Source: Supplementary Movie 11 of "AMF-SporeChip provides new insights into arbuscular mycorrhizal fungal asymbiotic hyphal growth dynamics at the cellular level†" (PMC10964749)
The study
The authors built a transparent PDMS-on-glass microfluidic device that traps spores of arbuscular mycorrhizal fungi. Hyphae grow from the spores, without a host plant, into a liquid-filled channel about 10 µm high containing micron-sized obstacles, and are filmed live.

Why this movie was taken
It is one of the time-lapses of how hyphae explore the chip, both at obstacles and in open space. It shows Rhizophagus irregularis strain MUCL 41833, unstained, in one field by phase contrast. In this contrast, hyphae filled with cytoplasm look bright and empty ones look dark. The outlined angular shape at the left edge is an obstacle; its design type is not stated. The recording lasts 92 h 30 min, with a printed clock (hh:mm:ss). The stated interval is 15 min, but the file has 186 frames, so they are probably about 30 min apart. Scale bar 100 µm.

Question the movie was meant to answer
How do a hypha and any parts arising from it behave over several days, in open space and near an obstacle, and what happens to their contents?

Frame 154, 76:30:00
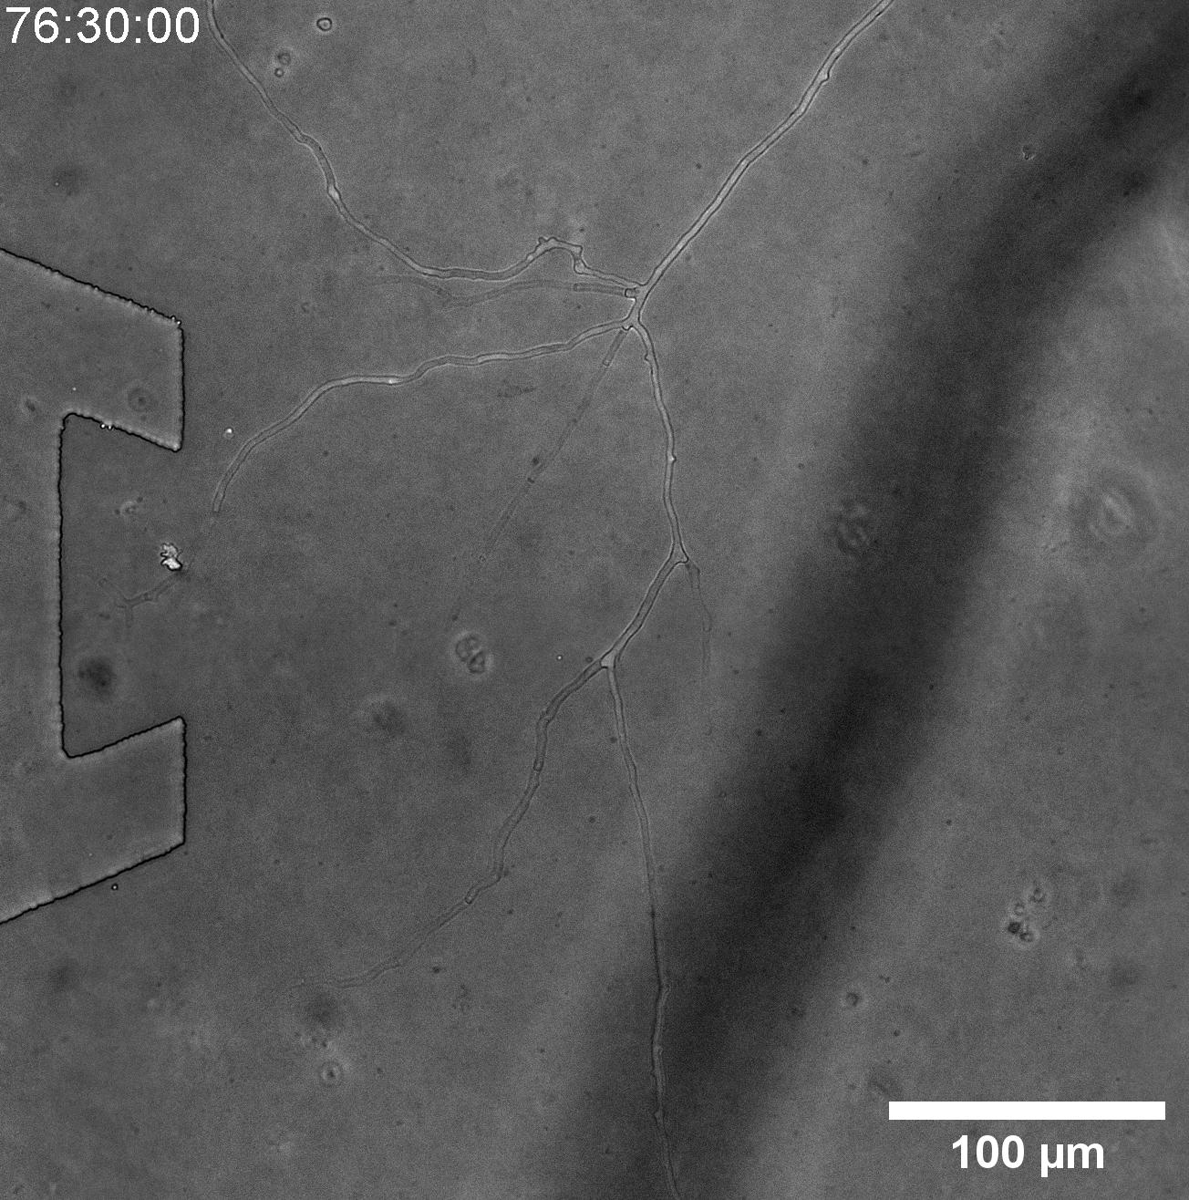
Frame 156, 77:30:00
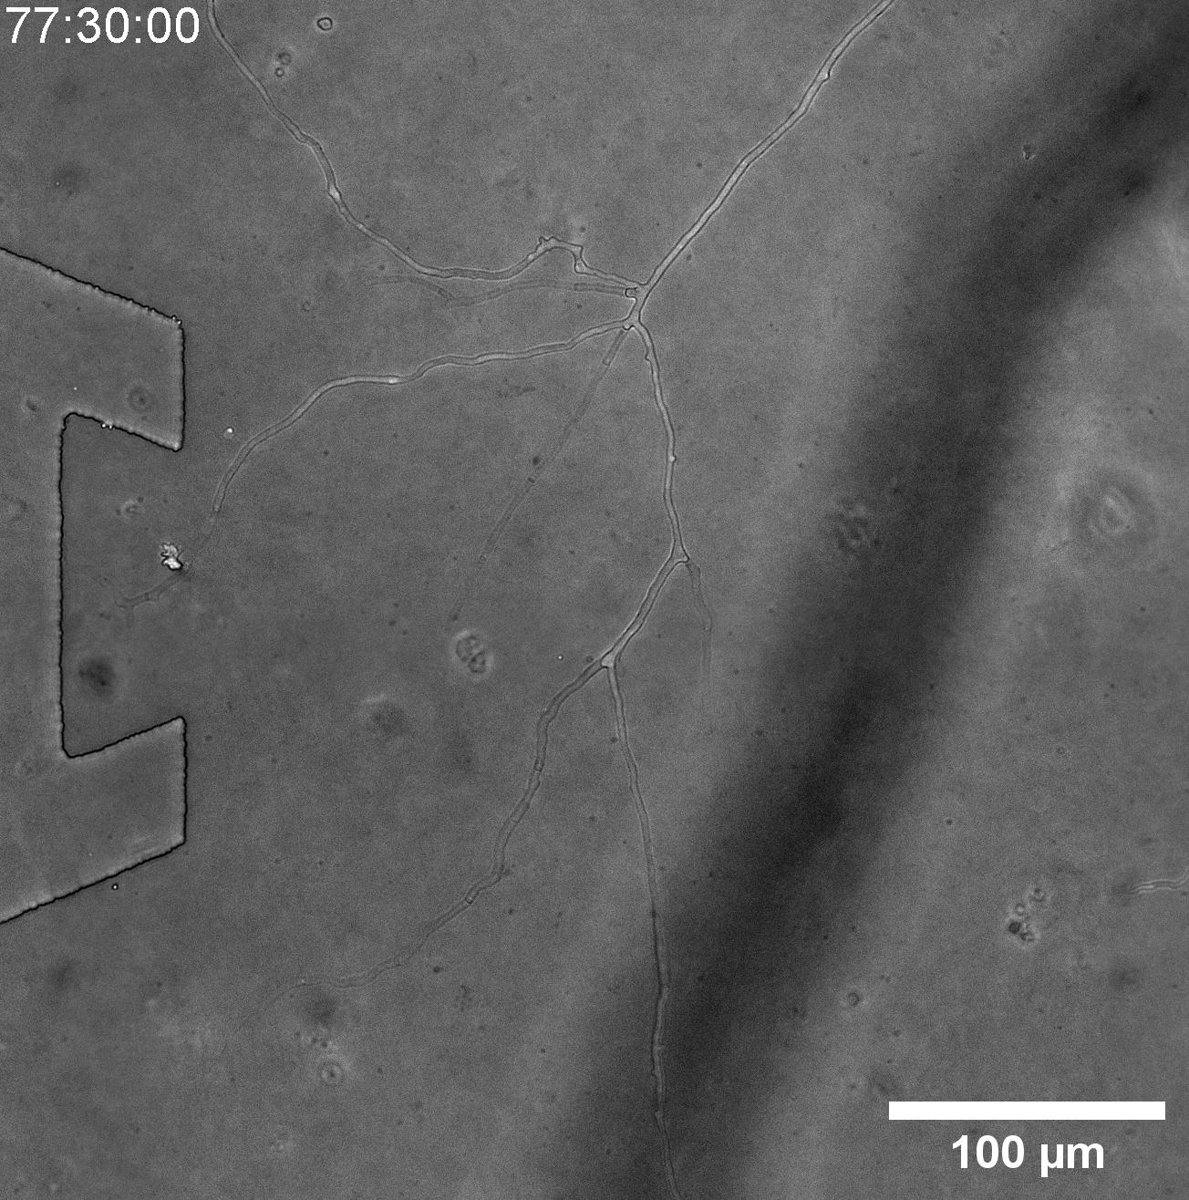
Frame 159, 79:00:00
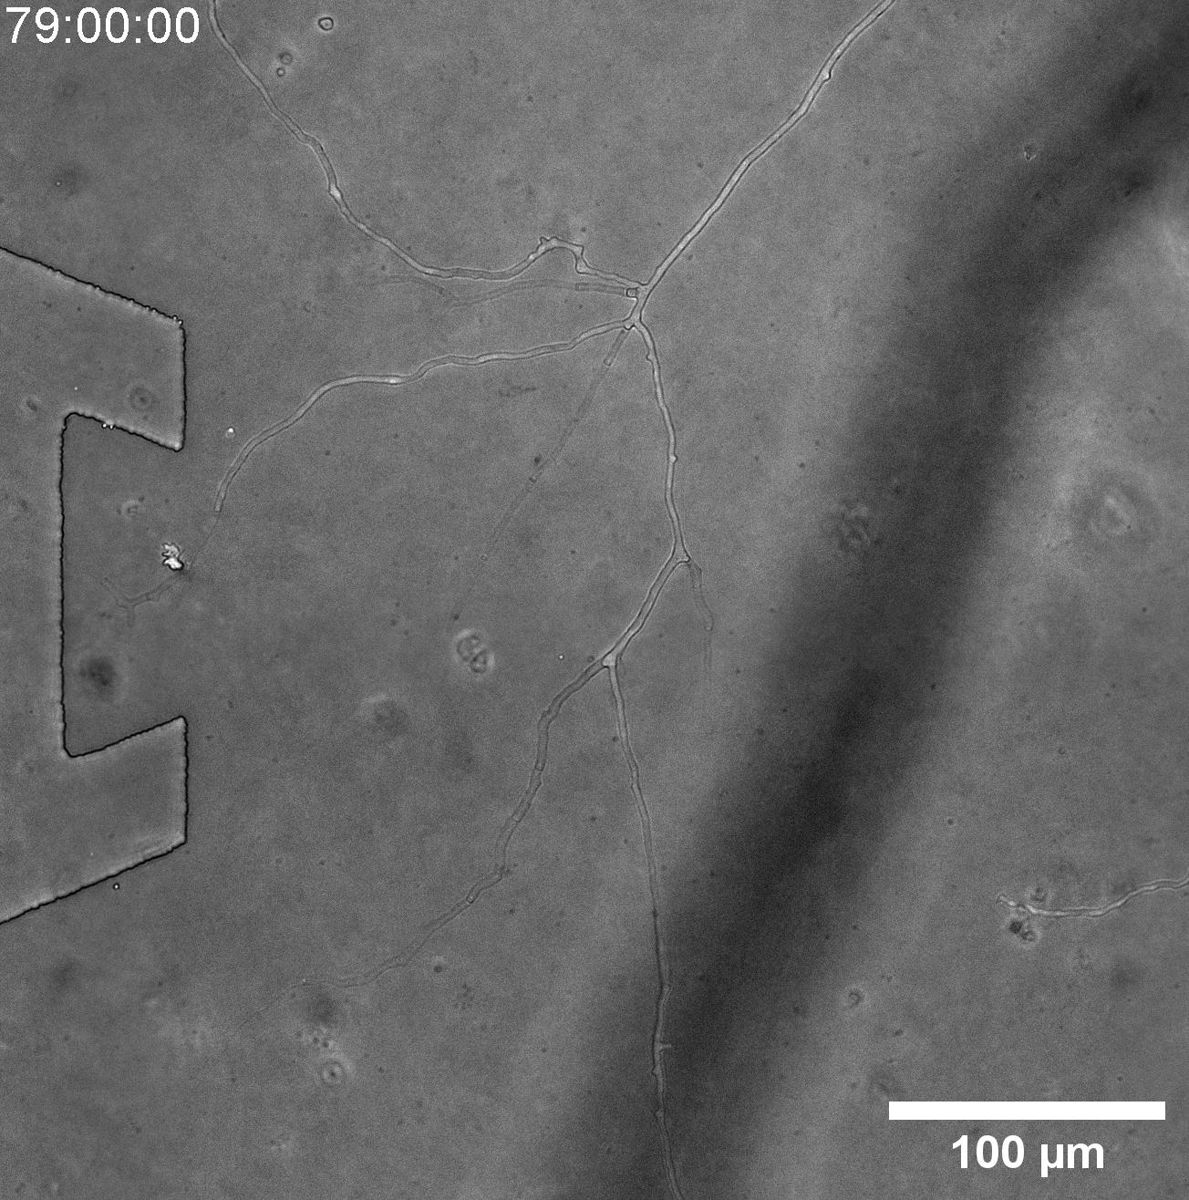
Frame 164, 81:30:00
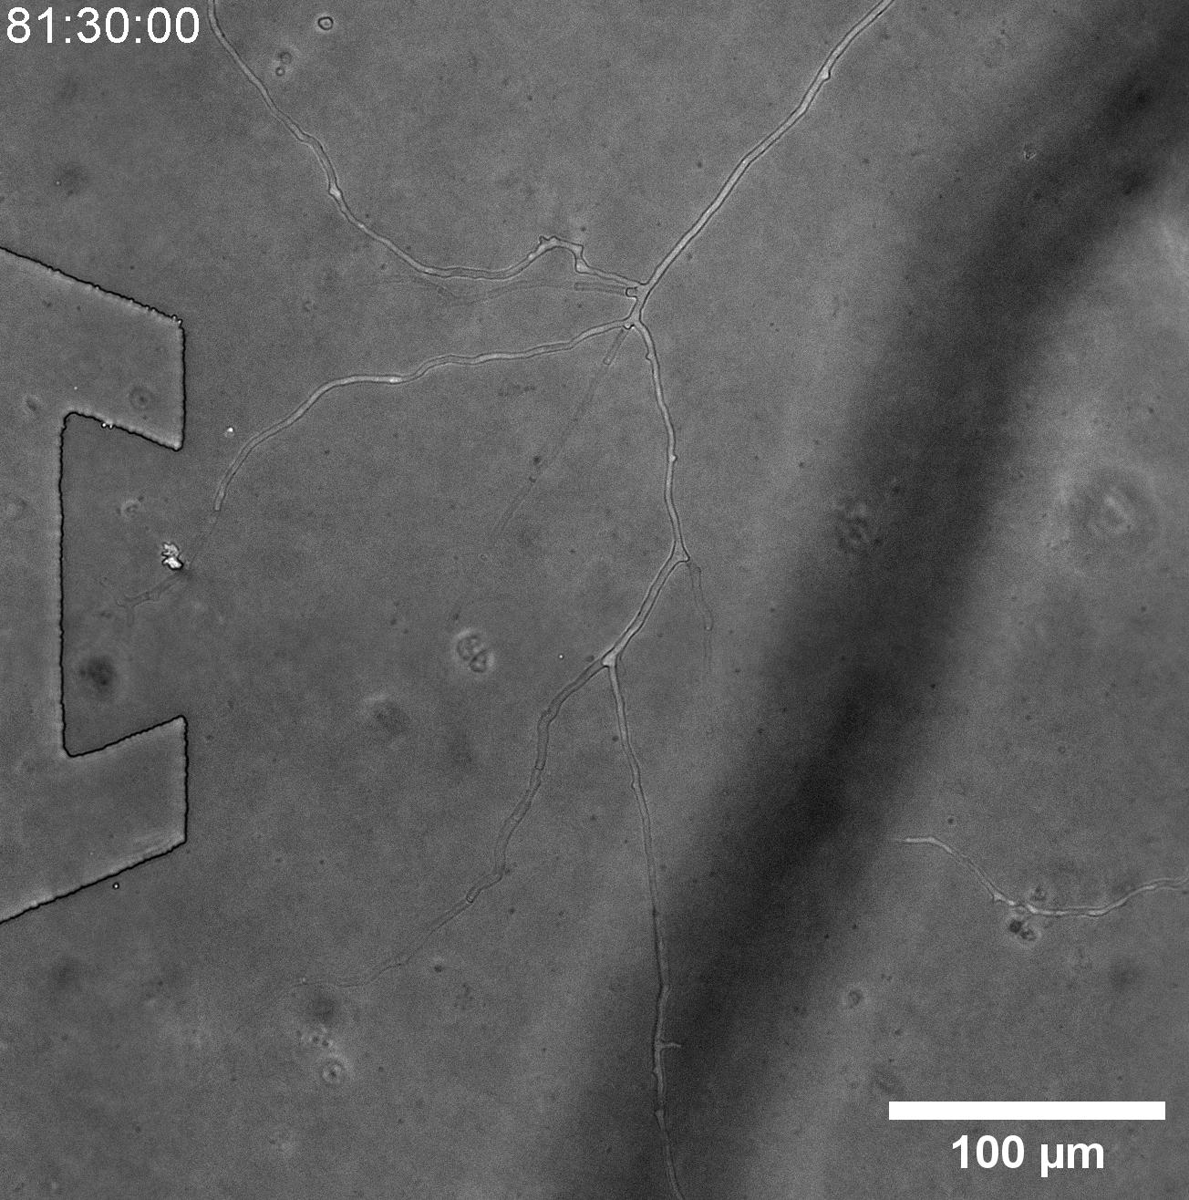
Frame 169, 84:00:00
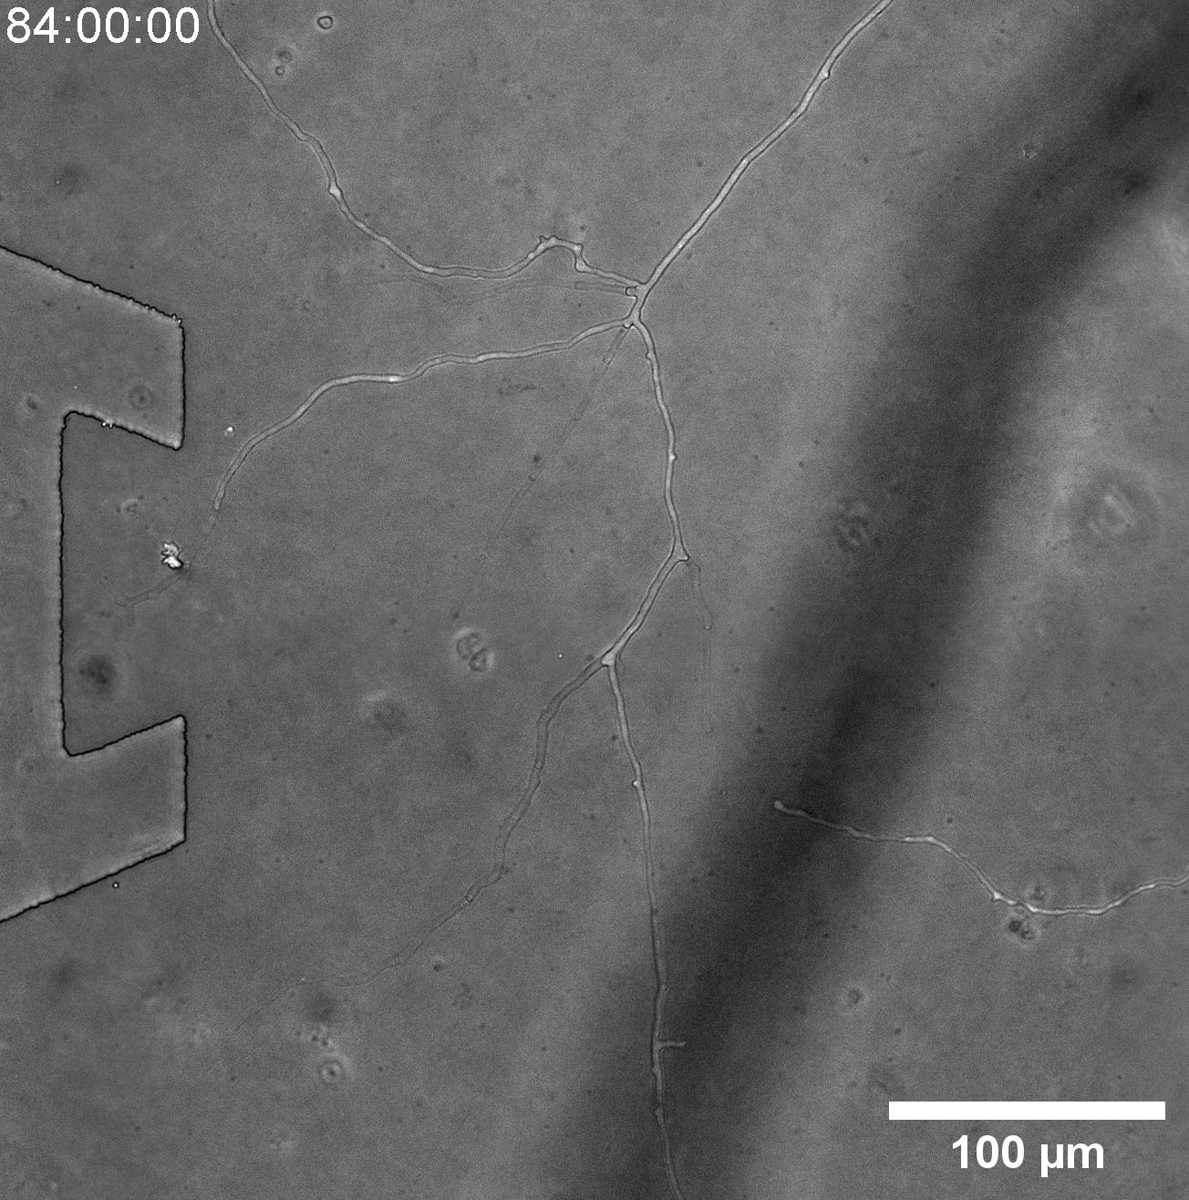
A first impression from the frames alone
A wall irregularity swells into a bright knob before the approaching hypha arrives. Seen: a slight irregularity on the distal branch brightened into a knob from about 82:30, while the newcomer was still tens of µm away (about 50 µm at 84:00). The newcomer reached this branch by 85:30 and ended beside the knob. Established: compatible hyphae of this species can fuse, and remote sensing between hyphae has been proposed. Inference: the resident hypha may prepare a fusion or branch site before touch, which would be pre-contact signalling over about 50 µm in liquid. A chance branch initial is the main alternative, because this network often forms bumps on its own.

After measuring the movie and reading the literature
Fungal thread grows knob; arriving thread hooks to it
In one event, a small bright bud grew on a fungal thread for about five hours before another thread arrived, crossed over, turned back and stopped against the bud; whether the approach triggered the bud is untested, and two similar meetings in other movies showed no such bud.

The cause of this knob cannot be tested here: that needs many encounters with matched partner-free controls. The nearest available test, two tip-to-side contacts in other movies of another strain, showed no prior knob (0 of 2). What follows rests on one event.

Late in the recording a second hypha enters from the right and reaches the first. The resident had already made a bright knob near the meeting point. After local registration its peak rises from 12-17 grey levels at 74:30-78:00 to 37 at 80:00, 71 at 83:00 and 103 at 85:00, with some backward steps early on, while blank background and the hypha lower down stay flat. Its area reaches 35 px at 85:00 and levels at about 60 px. It is not a focus effect.

The first account needs correcting. The bump is clear by about 80:00, when the newcomer was about 115 µm away, not 50. It lies on the wall facing away from the newcomer. The newcomer crosses the resident about 15 µm below the knob, emerges on the far side, bends back, and stops against the resident at the knob by 86:00, with no growth in the remaining 6.5 h. This looks like homing, but a single hook could be accidental; a sharp kink occurs elsewhere.

Did the resident prepare a landing site? The evidence points both ways. For an independent bud: the network was dimmest at 75-77 h and then recovered; a second side branch began on the same hypha at 75:30-77:30 and nothing met it; buds and swellings formed elsewhere without a visible partner. Against it: by 80:00 the trunk had brightened only slightly while the knob had more than doubled; two older bumps lower on the branch did not become bright knobs; and the knob stayed short and stopped enlarging after docking. Knob brightness and tip distance both change steadily with time, so their match proves nothing. I favour an independent bud that the newcomer found (about 55%). Fusion and content transfer were not shown.

The paper uses Movie 11 for retraction and branching; its Figs 5 and 7 do not show this event. It argues generally for signalling before fusion, in MUCL 43194. The nearest opened papers describe attraction between tips and directed fusion branches. I found no matching knob in print, but the search was limited and s009.pdf was not read.

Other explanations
(a) The approaching hypha induced the knob at a distance (first reader's idea), about 25%. For: knob brightness rises as the tip nears, it stays a peg, it becomes the docking site, and it outpaces the general refilling. Against: it is on the far side; onset came at about 115-150 µm; knob growth and tip distance both change steadily with time, so their correlation is not a test; 0 of 2 other tip-to-side contacts had a prior knob.
(b) Debris caught on the wall, about 10%. For: compact, very bright, no elongation. Against: grows in place from a wall irregularity over about 5 h.
(c) Focus, drift or display artefact, below 3%: neighbouring wall and blank background do not follow it.
(d) The hook is accidental curling in a thin channel, about 35% (concerns the hook, not the knob). For: one event; kinks and bends occur elsewhere, including a sharp kink at 34:30-36:00. Against: it closes on the knob and growth then stops for 6.5 h.

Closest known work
Nearest: PMC10964749 (source; opened): same organism and chip, directed approach and fusion with proposed signalling. Left as new: in one event, a lateral knob on the resident before touch, and a newcomer that crosses over and hooks back to it.
PMC12712441 (2025 review of AMF mycelia; opened): R. irregularis outcomes, including pre-fusion incompatibility with tip swelling on contact. Differs: swelling on contact, not before.
PMC7989550 (hyphal healing, same species; opened): attraction between growing tips suggested in Glomeraceae, possibly by a diffusible substance. Differs: injured hyphae, tip to tip.
PMC3068686 (Neurospora hyphal fusion; opened): fusion branches grow directionally before fusing. Differs: another phylum; branches rather than a short knob.
PMC9938072 (anastomosis in MUCL 41833 under fungicides): search abstract only, not opened.
From memory, untested lead: ascomycete work describes tips homing to short side pegs.

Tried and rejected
First fixed-window trace was centred too low and caught the crossing point, not the knob; replaced by local registration. Focus and drift artefact rejected. The claim that the knob faces the newcomer rejected. A prior knob in Supp. Movies 7 and 9 looked for and not found (0 of 2). General refilling as the sole cause not accepted: trunk change by 80:00 was too small. Content transfer after docking could not be separated from refilling.

